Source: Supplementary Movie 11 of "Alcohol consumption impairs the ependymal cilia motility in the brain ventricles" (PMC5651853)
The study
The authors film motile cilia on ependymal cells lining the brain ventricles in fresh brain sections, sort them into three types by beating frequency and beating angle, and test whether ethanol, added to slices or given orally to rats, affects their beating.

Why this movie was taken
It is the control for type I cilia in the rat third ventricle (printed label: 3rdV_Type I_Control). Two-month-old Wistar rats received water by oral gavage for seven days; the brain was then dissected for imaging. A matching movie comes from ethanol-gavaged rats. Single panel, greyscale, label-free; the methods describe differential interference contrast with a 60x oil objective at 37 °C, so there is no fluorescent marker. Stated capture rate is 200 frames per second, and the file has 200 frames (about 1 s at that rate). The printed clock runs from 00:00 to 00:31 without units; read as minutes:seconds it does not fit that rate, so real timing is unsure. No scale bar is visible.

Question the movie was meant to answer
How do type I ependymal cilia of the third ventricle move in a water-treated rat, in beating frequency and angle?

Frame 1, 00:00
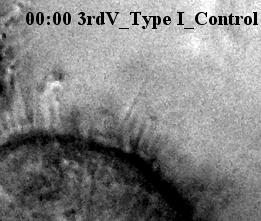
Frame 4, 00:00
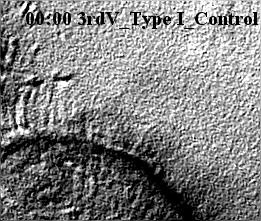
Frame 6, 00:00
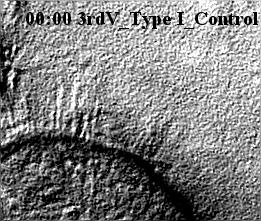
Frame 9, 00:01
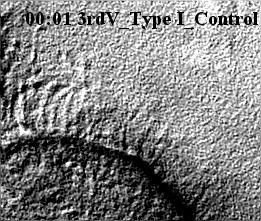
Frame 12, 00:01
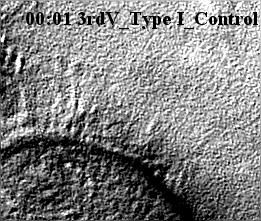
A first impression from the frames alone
A field labelled type I contains cilia of more than one frequency class. The movie legends define type I as at least 60 Hz. Only the tuft just past the crest reaches that. The conspicuous crest tuft (33-37 Hz) and the patch farther along (28-33 Hz) do not. Ciliary type may then be a property of a cell or tuft and not of a ventricular region, so choosing which tuft to measure could shift a control or ethanol average. That consequence is inference.

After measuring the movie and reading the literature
Neighbouring brain cilia tufts beat at different speeds
In a one-second control movie labelled "type I" (at least 60 beats per second), only one of four stretches of cilia along the brain-ventricle border beats that fast, at about 63 per second, while the other three beat about 29 to 37 times a second at the stated camera rate.

Beating angle, half of the paper's definition of a cilium type, was not measured here, and the true frame rate cannot be checked. What follows concerns frequency in one field from one rat.

Ependymal cells carry tufts of motile cilia that stir cerebrospinal fluid. The source paper calls them type I at 60 Hz or more, type II at 30-60 Hz and type III below 30 Hz. Movie 11 is offered as type I. At the stated 200 fps, 1 of 4 border regions reaches that rate. After registration against an 18-19 Hz tissue shake, the crest tuft peaks at 36.7 and 33.7 Hz, the tuft just past it at 63.3 Hz, the patch farther along at 30.6 and 32.7 Hz, and the far right at 29.6 Hz. Each peak is 1.8 to 3.2 times the largest of 60 frame-shuffled controls. Cycle counts in 0.98 s are 34, 62 and 29 for the first three. At the bases the slow signal gives way to the fast one within a few tens of pixels.

Not everything fits. A region near the tips (x118-140) moved from 52.9 to 62.0 Hz between halves of the movie and the far right from 27.6 to 32.5. A 63 Hz component also shows in the patch. The fast tuft has no half-rate peak, though its base has 1.6x power there. Methods allow 5-10 ms exposure; a slower true rate would leave no tuft above 60 Hz. The ratio between tufts, about 1.8 to 2.1, does not depend on that.

Other movies support this weakly: 2 of 5 show more than one rate along the border, and 1 of 5 crosses 60 Hz, marginally. One further file has a single significant patch; two were not testable.

The likeliest explanation is that tufts keep different rates. That each tuft is one cell is inference; slice injury could contribute. The paper counts one rate per movie and the text gives no rule for choosing cilia, so the authors may have counted the fast tuft, which fits the label. No shift of an ethanol average was tested. Figure 2 already draws types I and II along overlapping walls.

Frequency patches tied to cells are known in zebrafish, and rates varying across a field in mouse lateral ventricle. What is left as new is one rat third-ventricle field straddling a type boundary: a caution about the label, modest as biology.

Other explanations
1. Capture rate not 200 fps. Double rate (about 5%): all tufts reach about 60 Hz, but the fast tuft would be 127 Hz against the paper's type I mean of about 70. Slower (about 15%): Methods give 5-10 ms exposure, and 10 ms cannot exceed 100 fps; then the tufts would be about 32, 18 and 15 Hz and none would be type I. A rate only 6% below 200 would put the fast tuft under 60 Hz. The ratio between tufts survives any rate; the class labels do not.
2. 63 Hz is a second harmonic of about 31.6 Hz: about 7%. Against: no half-rate peak, and fast tuft and patch drift in opposite directions. For: 63.3 is close to twice the patch's mean rate, half-rate power at the base is 1.6x, and there are only 3.2 frames per beat.
3. Vibration or registration artefact: about 3%. The crest's 36.7 Hz is twice 18.4 Hz and tissue has a trace of it (1.5x), but the crest has 7.8x and 36.7 is not among the ten strongest shift peaks. The 74 Hz in the crest and 55 Hz in the patch coincide with shift peaks and are not used as evidence.
4. Slice injury or run-down slowing some tufts: about 30% as a contributing cause, compatible with the observation; the commentary raises viability decline.
5. The authors counted only the fast tuft: cannot be tested, quite likely; it would explain the label and leave the mixture.

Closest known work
Nearest: PMC9940908 (passages read), zebrafish nose and adult brain tela choroidea: beat frequency is heterogeneous, in stable patches, and cilia on one cell share a rate. Same kind of result. Left as new: one rat third-ventricle field in which adjacent tufts straddle a published type boundary.
PMC11870595 (preprint, passages read), mouse lateral ventricle: CBF heat maps with "varying CBF across the field". Same phenomenon in mammalian ependyma; normalised scale, no type test in the passages read.
PMC3607980 (passages read): many-region FFT on rat ependymal edges, 34-52 Hz, warns of selection bias.
PMC3555703 (passages read): rat ependyma at 37 C, mean 36.4 Hz, close to the slow tufts here; notes that large apertures may span cilia of different frequencies.
PMC6945116 (opened): commentary co-authored from the source group, says the classification is premature; no within-field rates.
PMC3839296 and PMC2791093 (passages read): mouse ependyma at lower rates (5-20 Hz accepted; mean 11.4 Hz); no within-field map in the passages read.
PMC9315228 (passages read): review repeating the three types.
The earlier third-ventricle paper (ref. 20 of the source) did not come up in searches and was not read.

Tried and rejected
Dominant frequency per pixel without registration: swamped by 18-19 Hz tissue shake. Folding at half rates to find a hidden subharmonic: no half-rate peak in the fast tuft. MOESM8 as a clean type I comparison: rejected, its tissue moves at 68-74 Hz. MOESM14 92-97 Hz as very fast cilia: rejected as a probable harmonic. MOESM15 as a mixed field, counted so in my first version: withdrawn, because its 40 Hz signal is below the null. Base kymographs: too noisy to count by eye. Not done: beating angle; type fractions in control versus ethanol (one movie each, uneven spectra).

